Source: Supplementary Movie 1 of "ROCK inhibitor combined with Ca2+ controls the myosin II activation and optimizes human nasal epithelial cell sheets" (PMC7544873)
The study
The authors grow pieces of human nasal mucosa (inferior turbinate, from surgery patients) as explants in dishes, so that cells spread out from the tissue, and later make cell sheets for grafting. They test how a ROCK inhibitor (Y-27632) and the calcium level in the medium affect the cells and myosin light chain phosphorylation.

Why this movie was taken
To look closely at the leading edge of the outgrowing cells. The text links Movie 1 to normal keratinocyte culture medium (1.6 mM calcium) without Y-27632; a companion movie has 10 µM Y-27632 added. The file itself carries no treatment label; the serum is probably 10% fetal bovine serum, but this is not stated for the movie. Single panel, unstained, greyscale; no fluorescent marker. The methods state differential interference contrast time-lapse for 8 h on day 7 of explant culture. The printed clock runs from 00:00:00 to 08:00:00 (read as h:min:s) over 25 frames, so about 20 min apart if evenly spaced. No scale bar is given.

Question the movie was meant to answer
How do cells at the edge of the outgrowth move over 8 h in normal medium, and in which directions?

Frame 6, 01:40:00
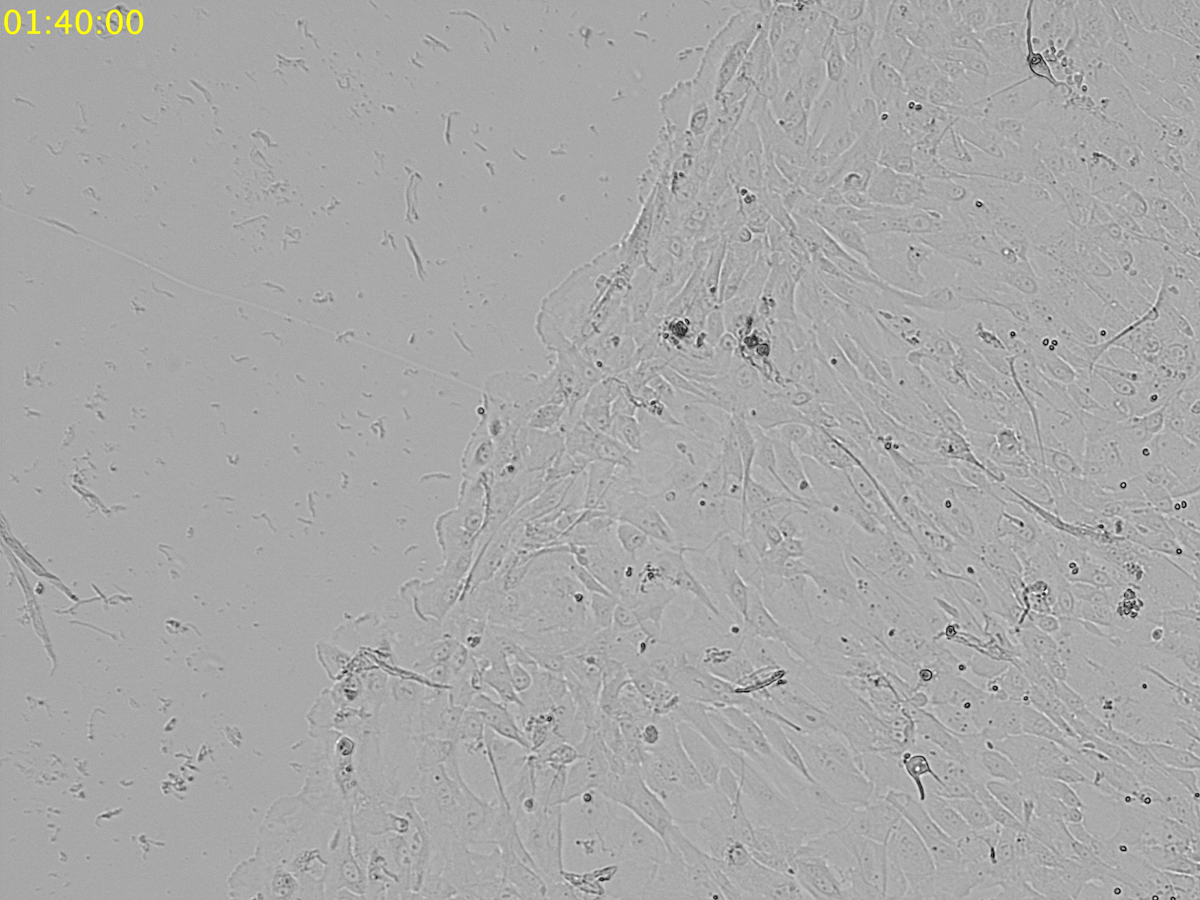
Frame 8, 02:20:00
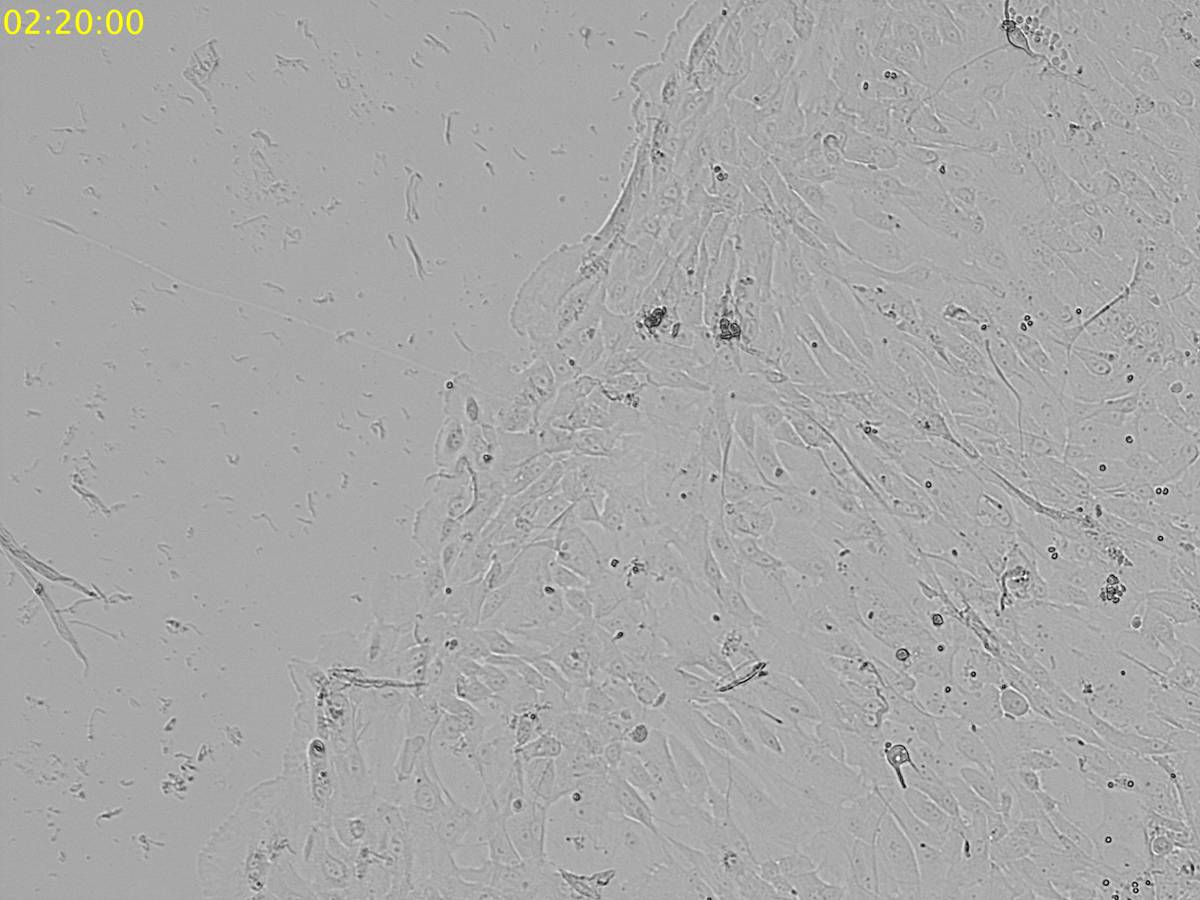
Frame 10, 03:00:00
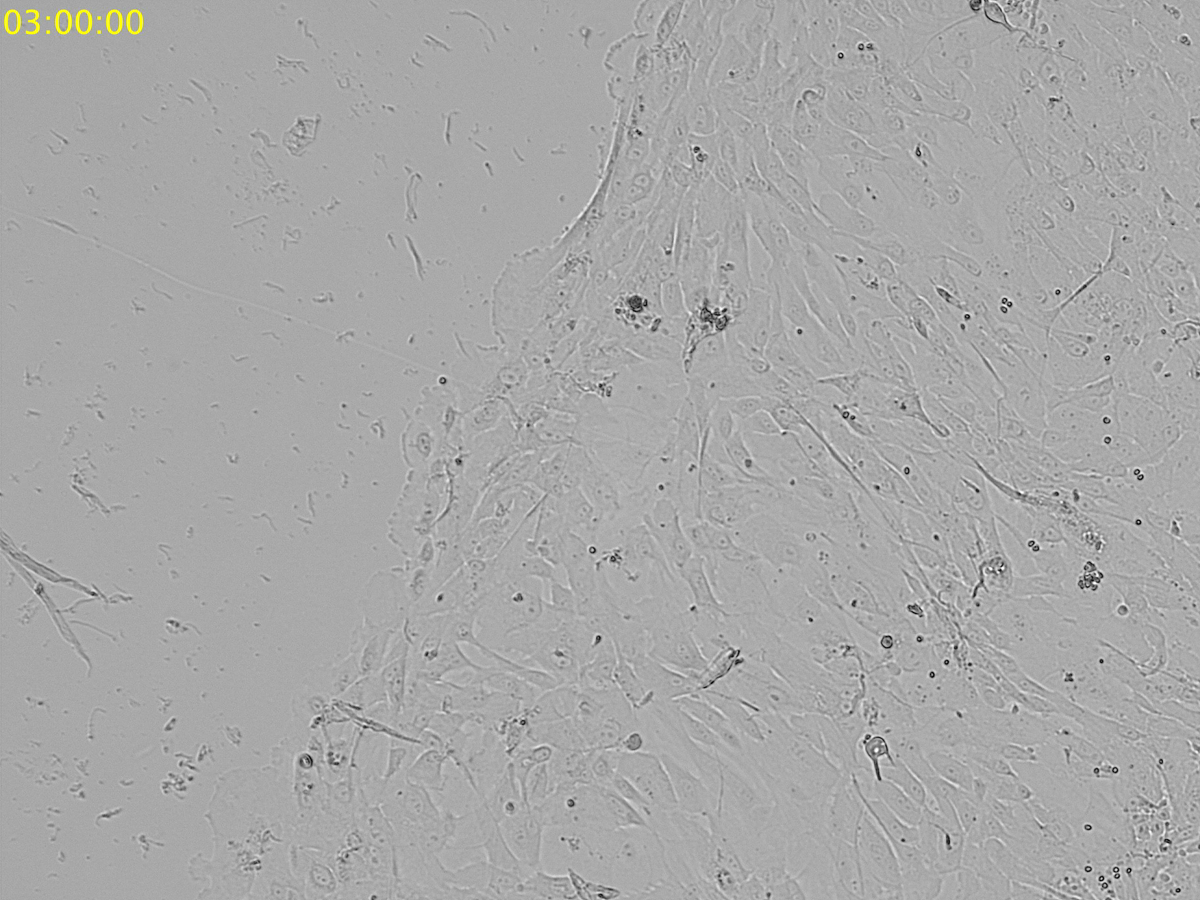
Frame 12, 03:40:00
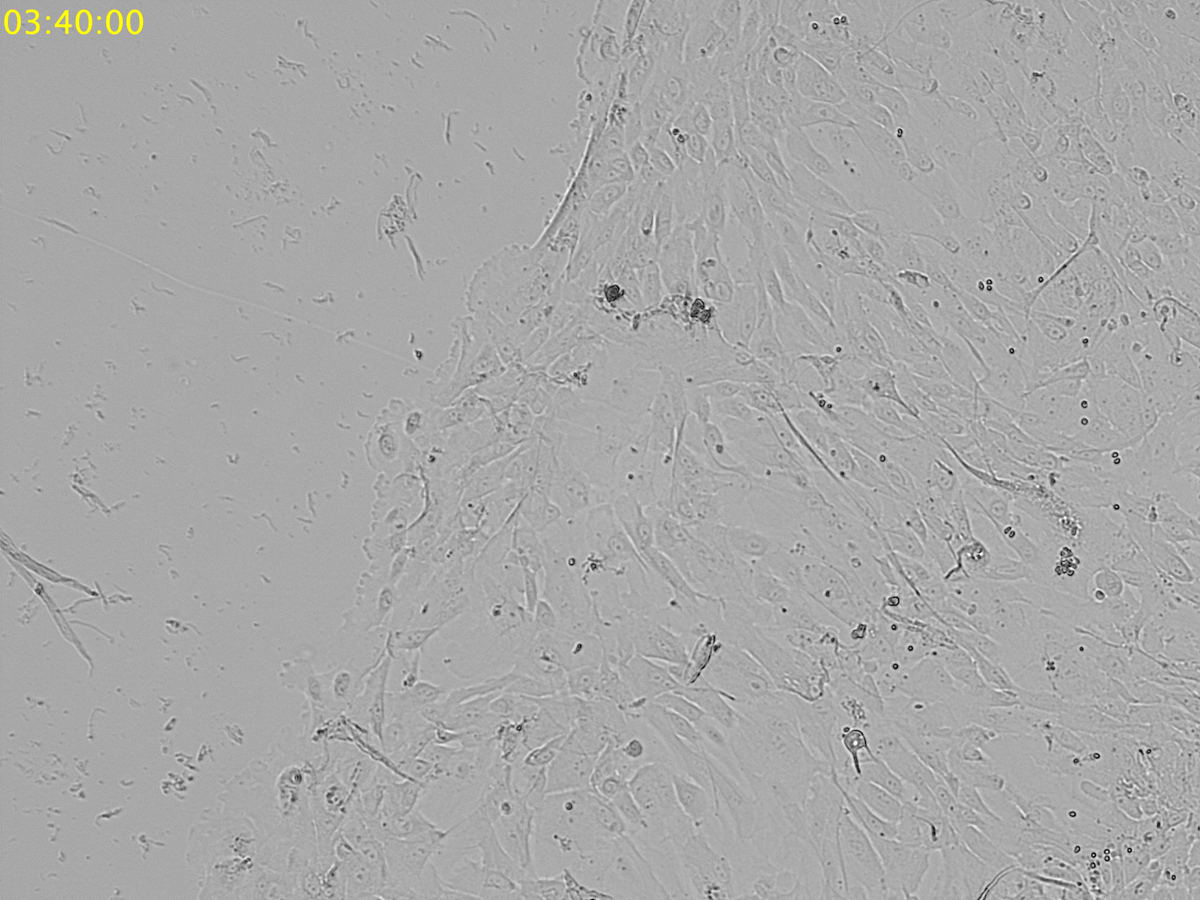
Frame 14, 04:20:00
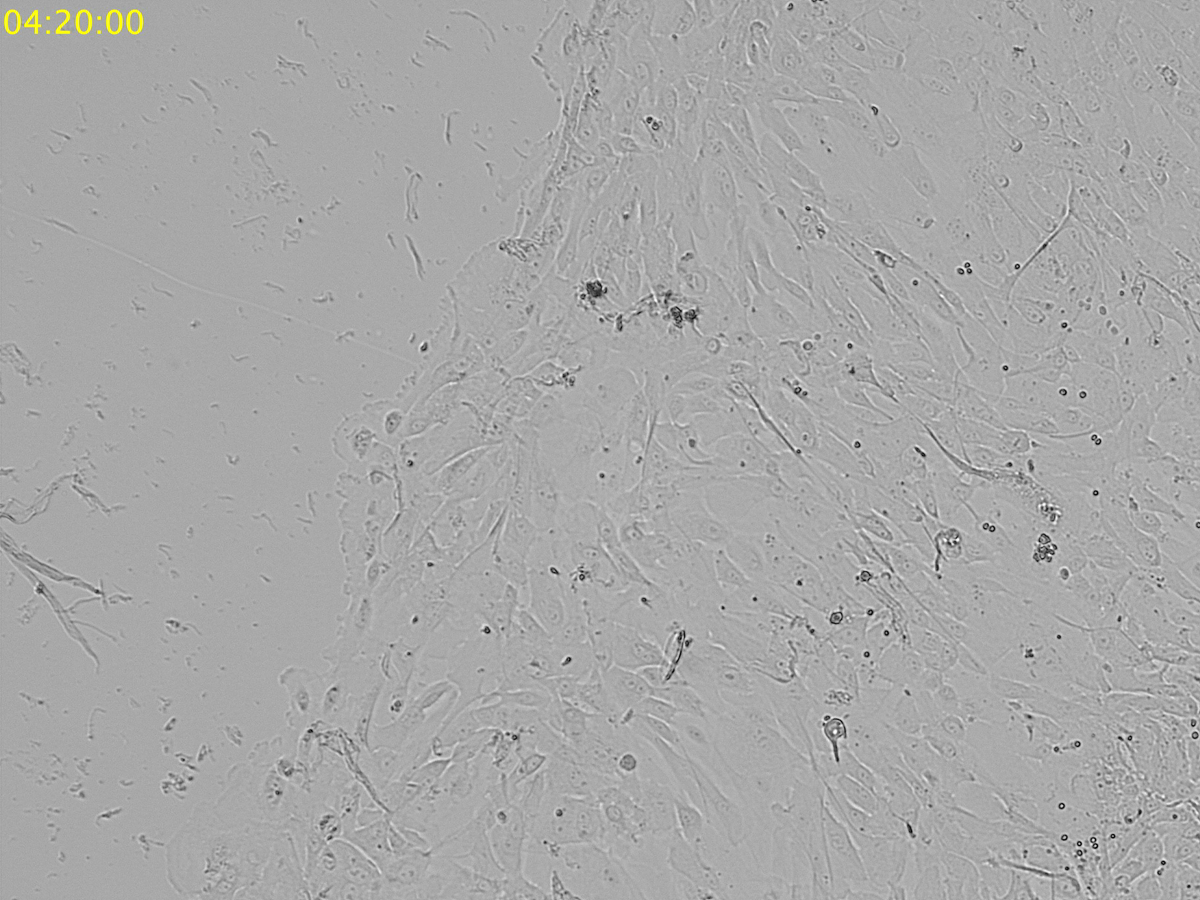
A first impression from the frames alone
The turn in migration direction spreads backward through the sheet, front to rear, against the flow of cells. The notes record that deep cells swing from the upper front toward the lower front, but not that they do so in sequence. By eye, carried bodies stop moving toward the upper front and start toward the lower front at different times. A dark round body behind the lower front turns at about 02:20-02:40, a small star-shaped body at about 03:00-03:20, and a rod-shaped body at about 04:20-04:40. A pair of dead cells deeper in turns at about 05:00-05:20, a stalked round body at about 05:20-05:40, and a vesicular body deeper still at about 05:40-06:00. A clump nearest the explant turns at about 06:40-07:00. Several of these keep a steady course until shortly before they turn, and their outward motion continues. A simultaneous slow drift crossing zero at different times therefore fits less well. Lower marginal cells had already veered by 02:20. The turn seems to travel roughly three times faster than the cells advance. Rearward waves of stretch and of ERK activity are known in other epithelial sheets. In this one, a tug from the sliding lower edge could be passed back cell by cell through junctions. The mechanism is inferred.

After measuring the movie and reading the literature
A change of heading spreads backward through cells
In one sheet of human nasal cells creeping outward, cells near the front swing their course downward first, and deeper cells follow region by region over about five hours, so the swing travels rearward about four times faster than the cells advance.

What cannot be tested comes first: this is one explant, without a second untreated movie, force, junction, signalling or cell-type readout. The motion is measured; its cause is inferred.

Most of the sheet starts by moving up and left, roughly straight out from its edge, and ends moving left and down. The first reader claimed that this swing passes backward through the sheet. In this movie it does. Debris on bare plastic stays still. Eight named riding bodies change course between frames 7.75 and 20.5, the deeper one later in 25 of 28 pairs; with two upper bodies, 40 of 45. All ten turn sharply and move with the tissue around them. Of 103 virtual tracers following the tissue, 97 turn, and their times form a tilted plane (R2 0.75) whose direction lies close to the inward normal of the margin. The turn travels at about 53 px per frame (44-73) against 10-13 for the cells. A simultaneous drift or step, put through the same analysis, gives slopes of 0.4-0.66 frames per 100 px; the real value is 1.8.

Some measurements narrow this. Deeper blocks are later in 8 of 11 neighbouring pairs; the turn does not climb through the tissue (upper later in 3 of 12); some blocks turn together. The maps show the first change at the lower margin, but few tracers cover it, so a tug from the lower edge is only a possibility.

The median swing is 48 degrees and leftward speed is mostly kept (76 of 97). Shear peaks and vertical stretch falls as it passes. Tissue texture mostly keeps its old axis (69 of 97 change by under 15 degrees), so in 59 of 97 places cells then travel more than 45 degrees off that axis, against 14 before. I read this as carrying or towing before reshaping. Fourteen places did rotate, axis order fell, and plastic itself gives a false axis, so I hold that loosely. Active chemical steering and release of an upward pull remain open.

The ROCK-inhibitor movie showed no rearward turn, with only 18 tracers from another explant. That does not show a need for ROCK.

The paper mentions partial inward movement at the edge only; Figures 1, 2 and 5 plot no motion within the outgrowth. Nearest is the backward velocity wave of PMC5990758, a lengthwise speed change. A one-time change of direction was not found in print. I call it a new case of a known kind.

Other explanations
1. Simultaneous drift crossing zero at different times. For: mean vy drifts downward through the movie. Against: null slope 0.4 vs 1.8; 10 of 10 bodies hinge. 0.04 as the whole story.
2. Fixed flow pattern through which cells are carried. Against: the zero line moves rearward in dish coordinates. 0.02.
3. Chemical relay (ERK/EGFR type) steering each cell. For: leader-to-follower ERK waves are known in MDCK (PMC8548211, opened). Against: texture axis mostly does not follow the flow (69 of 97 change <15 deg), but polarity was not seen and mechanics and ERK may be coupled. 0.25.
4. Release of the pull toward the upper front, or push from the explant redirecting the sheet. For: stretch falls at the turn and upward speed fades in the upper sheet. Against: the deepest tissue turns last. May act with towing. 0.2.
5. Stage drift, focus, or debris sliding over cells. Against: still plastic, small slip. 0.01.
6. A fibroblast or connective-tissue layer makes up or carries the sheet. For: elongated cells; the paper reports connective tissue under epithelium and vimentin in migrating cells. Cannot be excluded; it changes cell type, not the kinematics.

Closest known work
Nearest: PMC5990758 (Tlili 2018; passages read). MDCK velocity waves travel backward at about 10 µm/min, opposite to cell motion; in its model a front cell pulls a follower that polarises after a delay. Same: rearward travel against the flow, tug-and-delay idea. Differs: repeated speeding and slowing along the advance direction, large-scale profiles averaged across the strip; no one-time change of heading.
PMC4109844 (Zaritsky 2014; passages read): backward waves of acceleration, stretching, directionality and coordination. Differs: directionality is an absolute ratio and mean margin-parallel velocity is about zero, so a signed collective turn would not appear.
PMC8548211 (passages read): ERK waves from leader to follower MDCK cells; no sideways turn.
PMC7235313 (passages read): model of a polarity wave from the edge at migration onset; recruits still cells.
PMC6131553 (keyword passages read): long-range keratinocyte streaming; no propagating turn in those passages.
PMC7935486: abstract only. Serra-Picamal 2012 known here only through PMC5990758.
Left as new: the changing quantity is direction, once, with advance speed mostly kept, in a primary human nasal outgrowth (one case).

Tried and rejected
First tracking used seeds offset by the sheet's title bar and followed neighbouring cells; corrected in a check. My earlier statements that the turn spreads 'rearward and up' and swings 'about 60 deg' are narrowed: through the tissue it does not go up (upper later in 3 of 12 block pairs) and the median swing is 48 deg. Margin rotation as the cause: in the lower half, within 400 px of the front, late flow lies up to about 40 deg below image-left while the normal stays 15-29 deg above it, so rotation alone is too small; the front trace had gaps and spikes. The outward component under the same analysis: 38 of 103 changed, R2 0.24, so no equally clear outward-speed wave. Movie 2: none detected, poor coverage. Searches for transverse or turning waves returned mostly irrelevant papers, so absence from print is weakly tested.

